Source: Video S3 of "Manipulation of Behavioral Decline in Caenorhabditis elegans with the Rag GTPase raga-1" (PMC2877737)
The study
The authors film single worms swimming in liquid at several ages across adult life, and use image analysis of body posture to measure the timing and form of swimming. They also ask whether genes can modify how this behaviour changes with age.

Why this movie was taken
It is a sample from the basic description of wild-type swimming at different ages. One wild-type adult on day 6 of adulthood swims in about 3 ml of liquid buffer (NGM without agar or cholesterol) on a plate. The view is a single greyscale panel with no fluorescent marker; the worm is dark on a pale background. In the paper, an ordinary swim cycle runs from a C shape through nearly straight to a reverse C and back, with bends in the dorsal/ventral plane. Recordings were made at 30 frames per second for 30 s; this file has 159 frames, apparently an excerpt, and its playback timing is not stated. No clock or scale bar is shown.

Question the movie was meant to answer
What body postures and movements does the worm make while swimming, and do they stay the same from cycle to cycle?

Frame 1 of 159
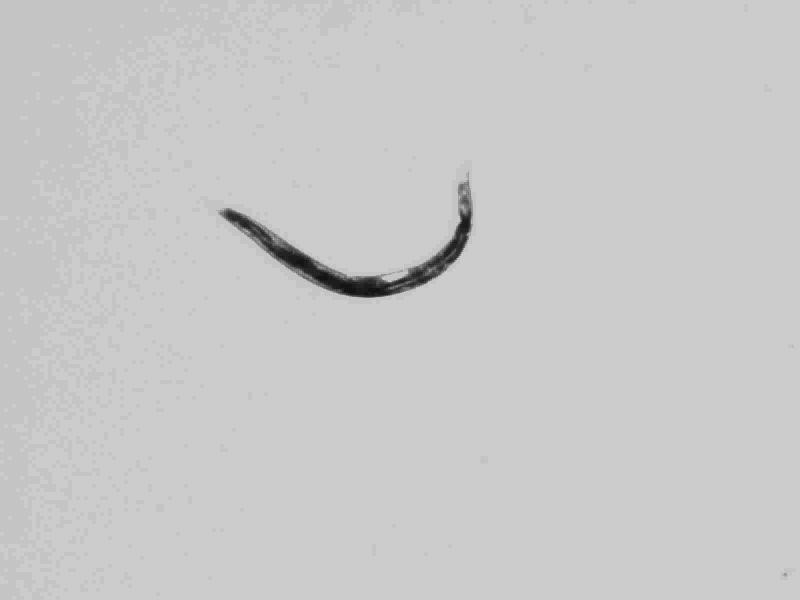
The system is a single adult C. elegans whose nervous system drives body-wall muscle against a flexible, pressurised cuticle. From other work, its muscles lie in four longitudinal strips, two dorsal and two ventral. Cholinergic motor neurons excite one side while GABAergic neurons help relax the opposite side, and stretch feedback helps pass each bend along the body. In water, where resistance is low, this circuit produces quick, long-wavelength alternation, so the animal swings from C to reverse C about once or twice a second when young. Day 6 is past the main egg-laying period, when muscle and neuromuscular signalling may be starting to decline. The experiment asks whether this animal repeats one stereotyped cycle or varies its postures.

Here the worm holds a C-like bend, so muscle along the concave side is presumably shortened relative to the opposite side. The curve is uneven: one half is nearly straight, while the other bends steeply close to its pale end, so contraction is not uniform along the body. The dark interior is mostly light-scattering intestine. The clear midbody patch on the concave side is probably gonad or uterus; gonad arms show as clear patches at low power and lie left or right of the gut [PMC5104504], so the patch cannot tell dorsal from ventral. The pale, translucent end is probably the head, with clear pharynx ahead of the dark gut, but one frame cannot settle polarity or show whether the bend is building, held or relaxing.

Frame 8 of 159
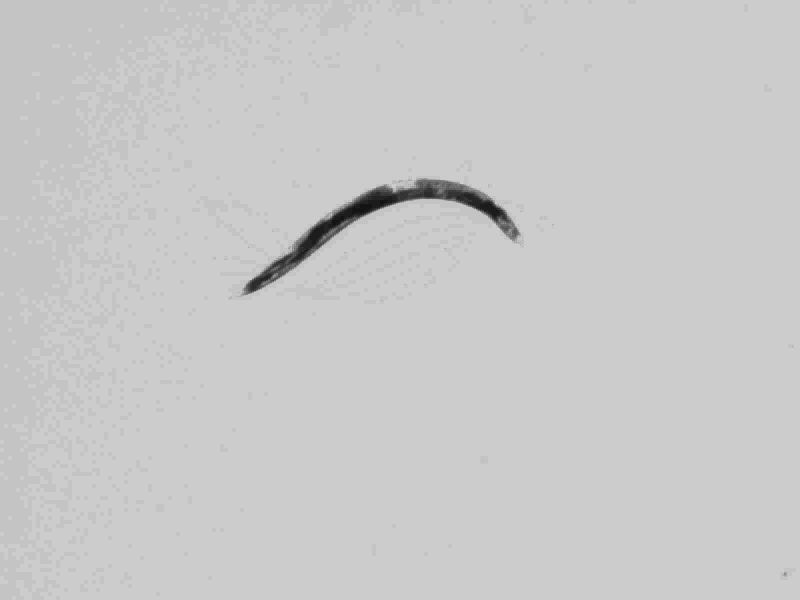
The worm switches from its first C to the opposite bend, and the reversal travels along the body. The pale end barely moves at first, then uncurls and bends the other way while the far half still carries the old curve. The body therefore passes through a shallow S before the new arc spreads past midbody, leaving the far end nearly straight.

This direction supports the pale end as the head, and the wave runs head to tail as in forward swimming. The midbody clear patch stays on the same flank, now convex, so the worm has not visibly rolled and muscle on the other flank is now presumably the shortened side. Head motor circuits probably start the switch, with stretch feedback recruiting motor neurons behind. At the recording rate, seven frames would be about 0.23 s, a brisk half-cycle, but playback timing is uncertain.

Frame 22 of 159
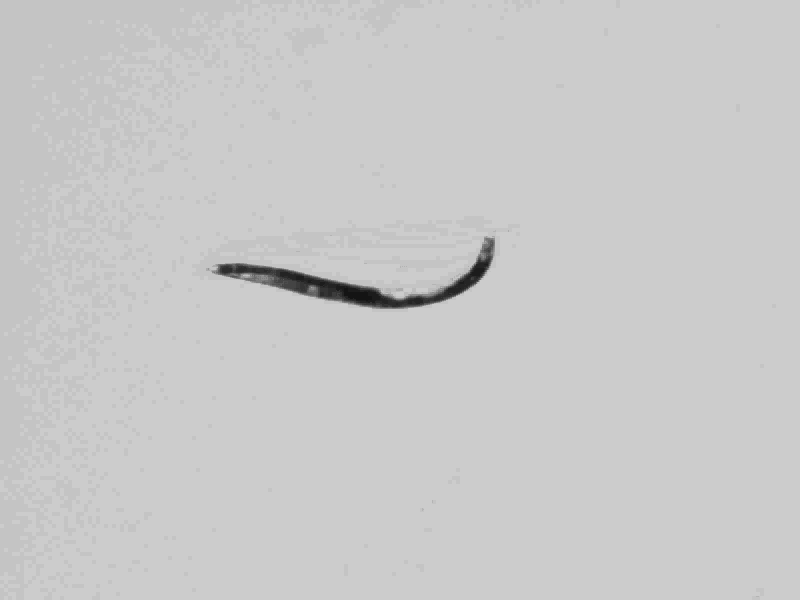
The worm completes the bend begun earlier, then appears nearly straight, then bends toward the clear-patch flank. The arc first reaches the tail half, making a fuller C at frames 9–10. The C collapses quickly as the head begins to turn the other way at frame 13, but the body looks almost straight until about frame 19, when the head curls and the bend spreads to midbody, leaving the tail half straight. The head again leads, supporting the polarity.

The straight stretch need not be a stall. The outline is shortest, about a fifth below full length, at frames 16–17, roughly when the next bend was due, and the head end is dark and blunt, so the body is probably bending or tipping toward or away from the viewer. The dark gut now lies along one flank in front and crosses to the other flank behind midbody, with clear gonad opposite it. The gut and gonad arms are known to swap left and right this way [PMC5104504], so we are probably looking at the worm's dorsal or ventral face, where dorsal/ventral bends are seen edge-on. A delayed head command, or dorsal and ventral muscle contracting together, could also give a straight, shorter body. One such episode cannot establish an ageing effect.

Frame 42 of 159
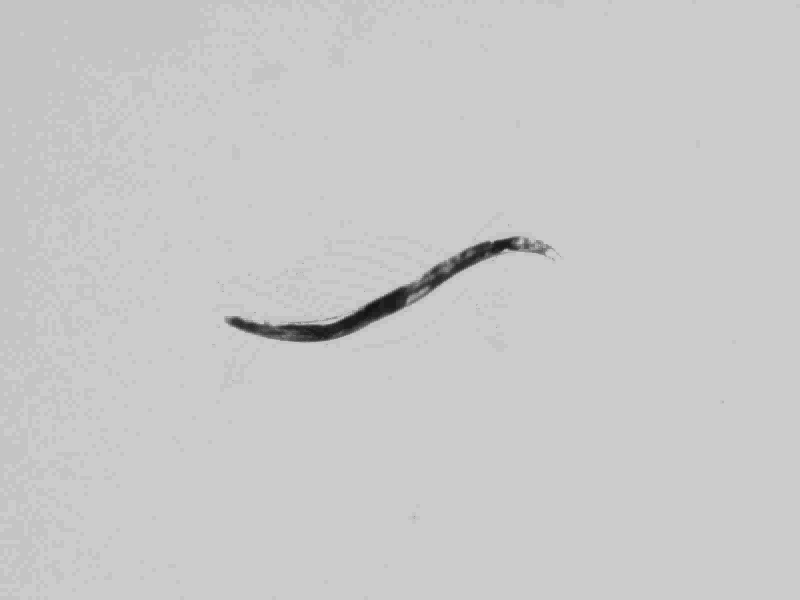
The worm leaves the straight stretch and runs one complete, fairly regular cycle. The bend started at frame 22 fills into a C by frame 25, reverses by frame 32 and returns to a C closely matching the first by frame 39; the next reversal has now begun at the head. Both changeovers visible in this run pass through a shallow S, with the head half already reversed while the tail half keeps the old curve. The half-cycles are similar, about seven frames each, or roughly 2 cycles per second if playback matches recording. The C at frames 24–25 comes about 15 frames after the C at 9–10, two ordinary half-cycles, so the oscillator probably kept its beat and one bend was lost from view. Head-to-tail coupling clearly works at day 6.

The head end is pale and extended again, favouring out-of-plane bending over co-contraction. The large clear patch shrinks on one flank at frames 24–28 and a clear slit appears on the opposite flank by frame 31, while the gut no longer crosses from flank to flank. The worm has therefore probably rolled about its long axis, so its dorsal/ventral bends again lie in the plane we see.

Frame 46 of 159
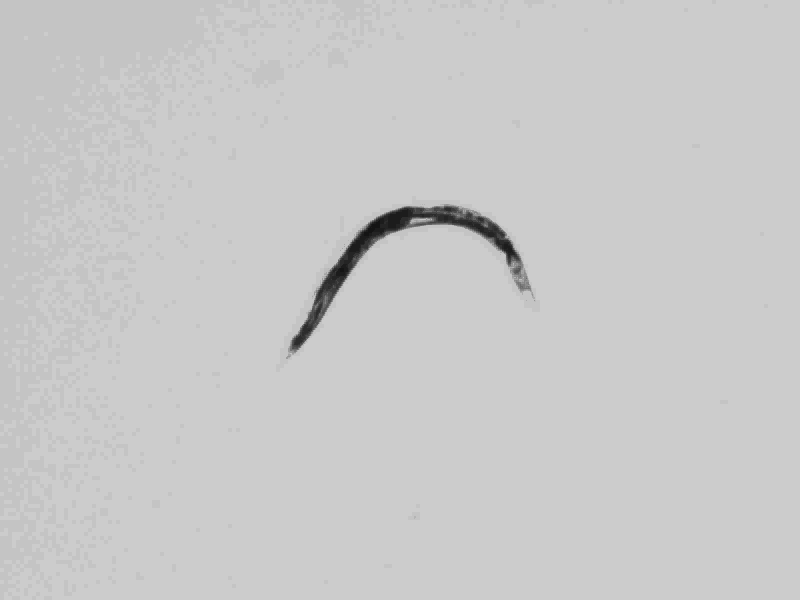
The worm carries the bend that began at its head down most of the body, completing the switch from a shallow S to an asymmetric C. The head half curls first and deepens steadily, while the old opposite curve retreats toward the tail. By frame 46 the arc is centred near midbody, and the tail half is almost straight. Muscle on the newly concave flank is therefore probably activated in sequence from the head, as muscle on the other flank relaxes; stretch feedback could relay the bend, though water drag and passive elasticity also shape the tail's lag.

This C comes seven frames after the opposite C at frame 39, so the regular half-cycle has held, with no new hesitation. The clear patch stays on one flank, which turns concave as the bend passes midbody, so the worm does not visibly roll here. The patch is probably gonad or uterus and does not say whether this bend is dorsal or ventral.

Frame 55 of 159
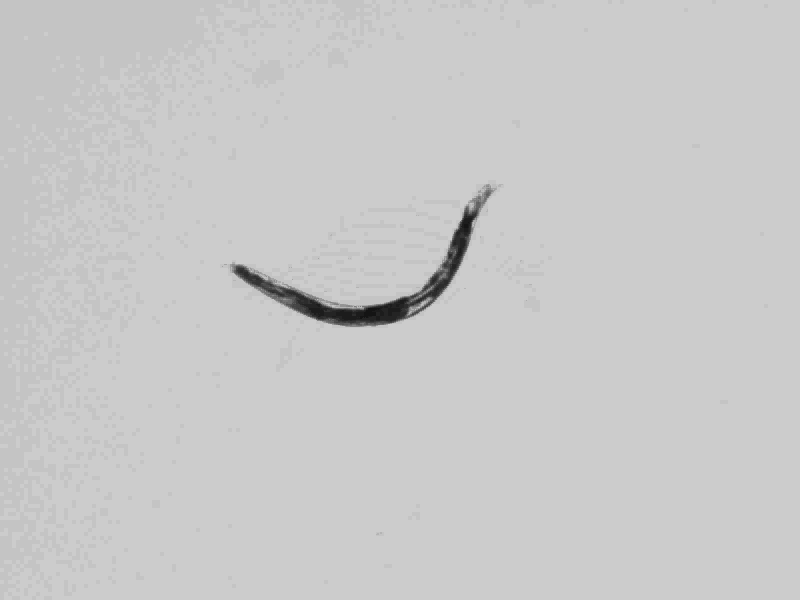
The worm completes another switch, from the patch-side C to the opposite bend, and its head has already begun to release the new curve. The C changes little from frame 46 to 47, then the head half straightens by frame 49 while the tail half keeps its old curve. By frame 51 the body is a shallow S, and by frame 55 the bend has moved from the front half to midbody. The clear patch stays on the same flank, now convex, so muscle activity has probably swapped sides without a roll.

At frame 55 the pale head turns outward while the tail half is only gently curved. Head circuits therefore probably start the next command before the tail completes this one, although drag could also deflect the head passively. This C matches the phase of frame 46 at about frames 53–54, a half-cycle of seven to eight frames. The rhythm has held without another stall, though one regular stretch cannot show how variable the animal is overall.

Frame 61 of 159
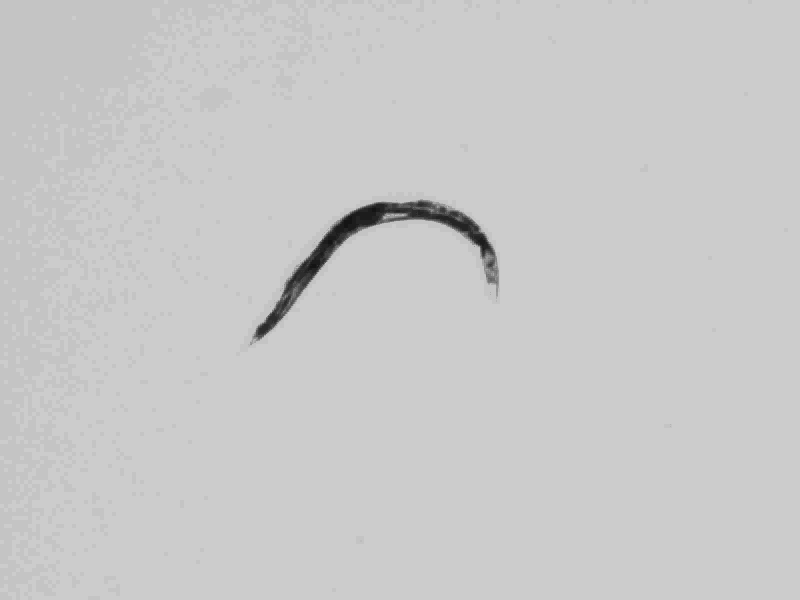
The worm completes another changeover, back to the patch-side bend, and the head leads again. The outward head turn I noted at frame 55 does not spring back: it grows into the new curve, which favours an active head command over passive drag. By frames 57–58 the body is a shallow S, with the front half reversed while the tail half keeps the old bend. The new arc then deepens and moves back until, by frame 61, it spans the head to midbody and the tail half is nearly straight.

The clear patch stays on one flank, convex before and concave now, so muscle activity has probably swapped sides without a roll. GABAergic neurons probably help relax muscle on the newly convex flank, though which flank is ventral cannot be read here.

This posture roughly matches frame 46, fifteen frames earlier, so the cycle has repeated with similar timing and form. The head-to-tail lag recurs too, suggesting that coupling between body segments is steady over these cycles.

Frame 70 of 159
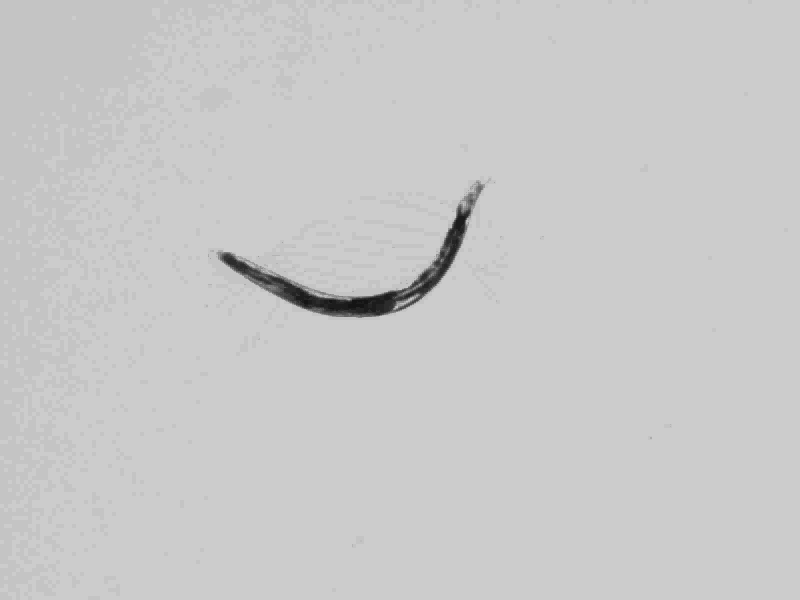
The worm swings back from the patch-side C to the opposite bend, and its head is already starting to undo the new curve. From frame 61 to 63 the old bend slides back past midbody as the head opens. The front half then straightens and reverses quickly, giving a shallow S at frame 65, while the tail half still holds the old arc; by frame 69 the new C reaches midbody.

The old arc flattens as it nears the tail, so bending is weaker there than in front. Declining relay of the command, weaker muscle or passive drag could each explain this, and it need not reflect age.

At frame 70 the pale head tips outward again, much as at frame 55, fifteen frames earlier. The cycle has thus repeated at the same period from the opposite phase, suggesting a steady oscillator with balanced alternation. The clear patch stays on the same flank, now convex, so there is no visible roll.

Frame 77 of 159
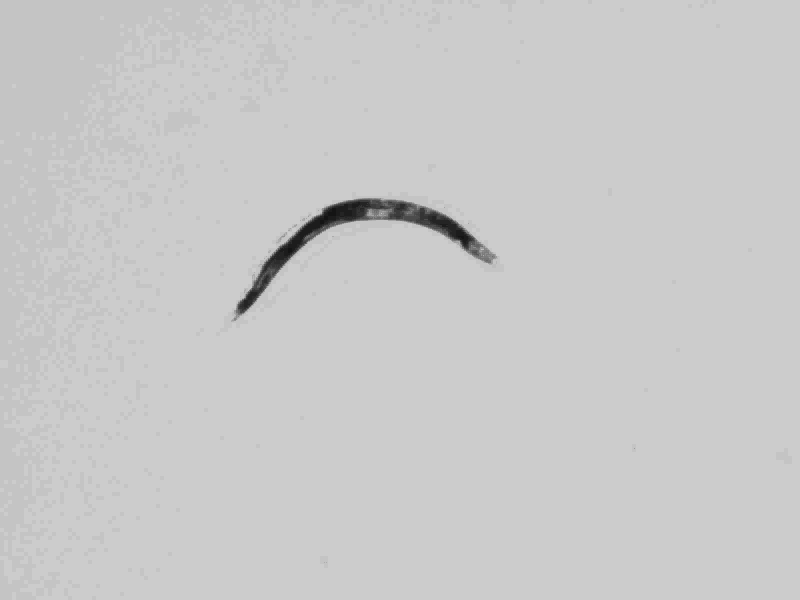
The worm completes another changeover to the patch-side bend, and its head is already starting to release it. The outward head tip at frame 70 again grows into the new command: by frames 72–73 the body is a shallow S, then the front half curls and the arc reaches midbody by frame 76. The old curve lingers at the tail until about frame 75. By frame 77 the head opens while the bend moves back, leaving the tail half only gently curved.

The front half swings fastest as it passes through straight, around frames 71 to 72. Stored elastic energy in the bent cuticle and muscle probably adds to the new contraction there. In other work, B-type motor neurons sense bending in front of them and pass it backward, which would fit this orderly lag.

Frame 76 matches frame 61 in timing, so the fifteen-frame cycle recurs, but the bend is shallower: the front half turns about 58° against nearly 80°. The outline is also about 8% shorter by frame 77 and the clear patch broadens toward the body's centre. The worm is therefore probably starting to roll or tilt, carrying part of the bend out of the plane we see, although weaker muscle drive would also flatten it.

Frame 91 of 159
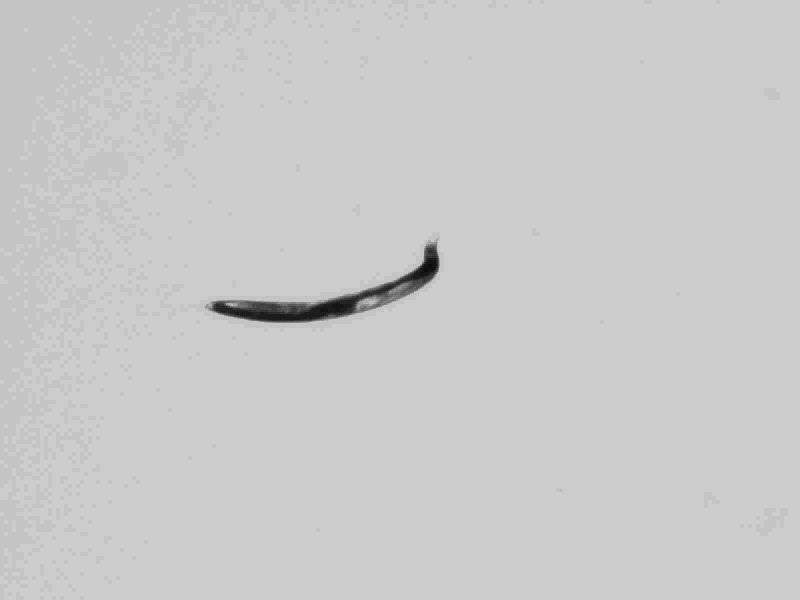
The worm drops a bend from view again. It first makes a well-timed changeover from the patch-side C: by frame 79 the front half has straightened, and by frame 84 the opposite bend has moved back to midbody. That bend is shallow, about 40° in the front half against about 65° on earlier beats to this side, and the outline is already about 12% shorter. The head then opens on schedule, giving a faint S at frame 86. The expected patch-side bend does not follow: at frame 89 the body is nearly straight, and by frame 91 the head has kinked sharply toward the same side as the bend just finished, with a shallow arc behind it. Frame 91 should roughly have matched frame 76, yet it shows a curve toward the other side.

The outline is about a quarter short at frame 91, when the missing bend was due, and the head is dark and blunt, as at frames 16–17. The gut again crosses from one flank in front to the other behind, but mirror-reversed, so the worm probably now shows the opposite face. The bend was therefore probably made edge-on to us; a steeply tilted head exaggerates any sideways angle. A head circuit that repeated or withheld its command would look similar.

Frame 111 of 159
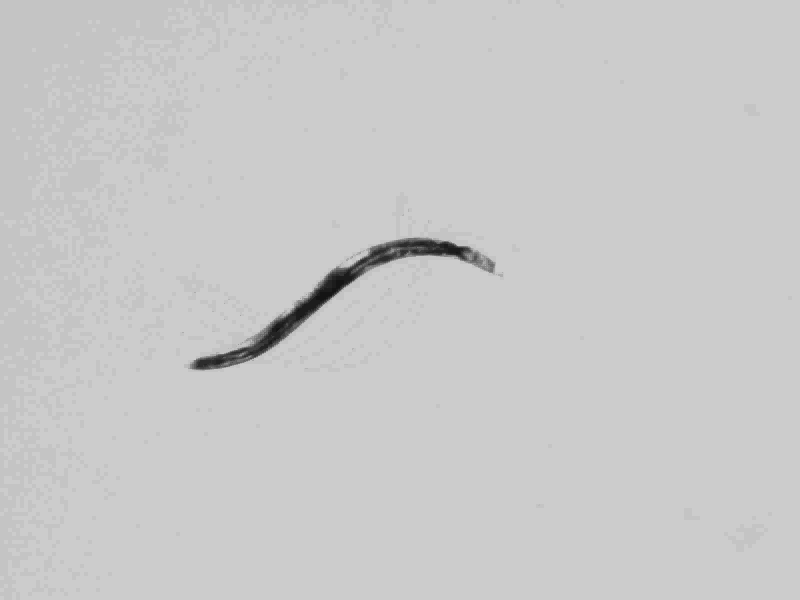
The worm's bends return to view and alternate again. By frame 94 the kinked head has extended and looks pale, and by frame 98 the patch-side bend spans the front half to midbody. The head then reverses at frames 100–101 while the tail keeps the old curve. The opposite C follows by frame 104 and is centred behind midbody at frame 108. At frame 111 the next head-led bend forms an S.

The front-half bend at about frame 97 comes 14 frames after the last one at about frame 83, two ordinary half-cycles. The rhythm generator therefore probably kept its beat through the pause, and only one bend is missing from the side view. Bends again travel backward at the earlier pace. Their visible depth grows from about 50° at frame 97 to over 80° at 105, as expected if the bending plane is turning back into view. The tail half bends as strongly at frame 108 as in earlier cycles, so muscle there works well.

Between about frames 104 and 109 the clear patch moves to the opposite flank and the gut stops crossing between flanks, so the worm is probably still rolling, as it seemed to after the first pause.

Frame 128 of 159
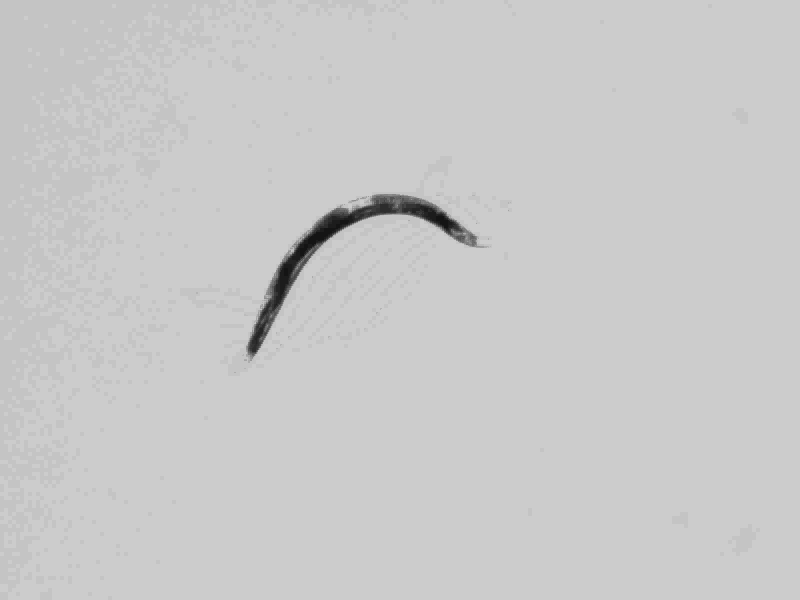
The worm runs a full regular cycle with no new interruption. The head-led bend of frame 111 becomes a C by frame 114, the head whips to the other side by frame 117, and the new arc runs backward from the front half at frame 119 to behind midbody at frame 122. The head then reverses again, and the C at frame 128 resembles frames 113–114. The S at frame 125 likewise resembles frames 110–111, giving a cycle of 14–15 frames, the same pace as before the pause. The oscillator and its relay are therefore intact.

The tail-half bend at frame 122 recurs fourteen frames after frame 108. It is again about seven-tenths as deep as the front bend, as in the cycle near frame 65, so the flattening toward the tail looks like a steady feature of the wave rather than a failing tail.

The clear patch stays on one flank, concave at frame 119 and convex by frame 128. From about frame 123 the clear region in front of it widens and the outline shortens slightly, so the worm is probably turning again toward a view of its dorsal or ventral face.

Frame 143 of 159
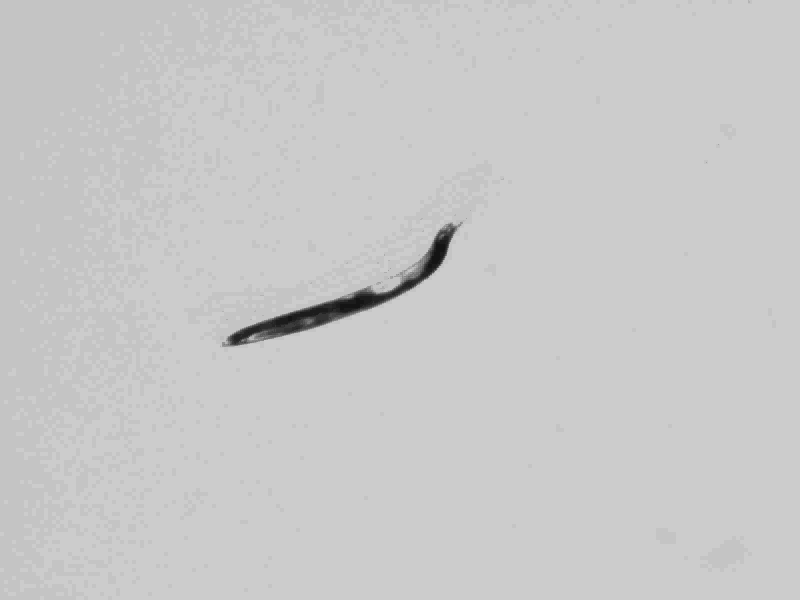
The worm drops a bend from view a third time. It first makes a well-timed head-led changeover: the head half has straightened by frame 131 while the tail half keeps the old arc, and the patch-side bend reaches midbody by frame 135. As before the second pause, that bend is shallow, about 37° against nearly 70° at frame 119, and the outline is 15% shorter. The head then opens, leaving the body almost straight at frames 138–139, but the opposite bend does not follow. Instead the head curves back toward the patch flank by frame 141, more gently than at frame 91. The curve reaches the front trunk by frame 143, when the head tip already turns outward and the trunk should have resembled frame 128.

The kink at 91 was away from the patch and this one is toward it, so the event is not tied to one flank. The dark, blunt head and an outline nearly a fifth short at frames 142–143, when the missing bend was due, again suggest bending edge-on to the viewer. The gut crosses between flanks as at frames 13–20 and opposite to frame 91, so the worm probably shows its first face again. A repeated or withheld head command remains possible.

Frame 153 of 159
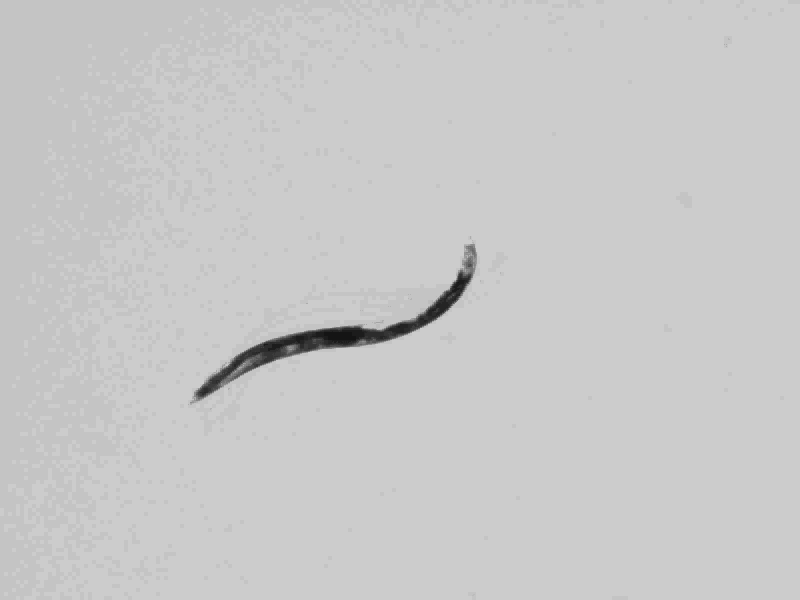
The worm ends the third interruption and its alternation is visible again. The head extends and turns pale by frame 145, then leads the bend away from the patch at frame 146. That bend forms a shallow C by frame 148 and moves behind midbody by frame 150, where it tightens. The head reverses at frames 150–151, and by frame 153 the front half curls toward the patch while the tail half still carries the old arc.

This C comes about 21 frames after its counterpart at frame 128 and 14 frames after the shallow bend at frame 134. As after both earlier pauses, the gap is two ordinary half-cycles, so one visible beat is missing and the rhythm is otherwise on time. A bend made edge-on during a roll explains this most simply; head circuits repeating one command for exactly one half-beat would look alike. The backward relay is immediately visible again.

The patch stays on the same flank but shrinks to a thin strip, now near the crossover of the S. After each earlier pause it changed flank only about a cycle later, so its position here does not yet speak against a roll.

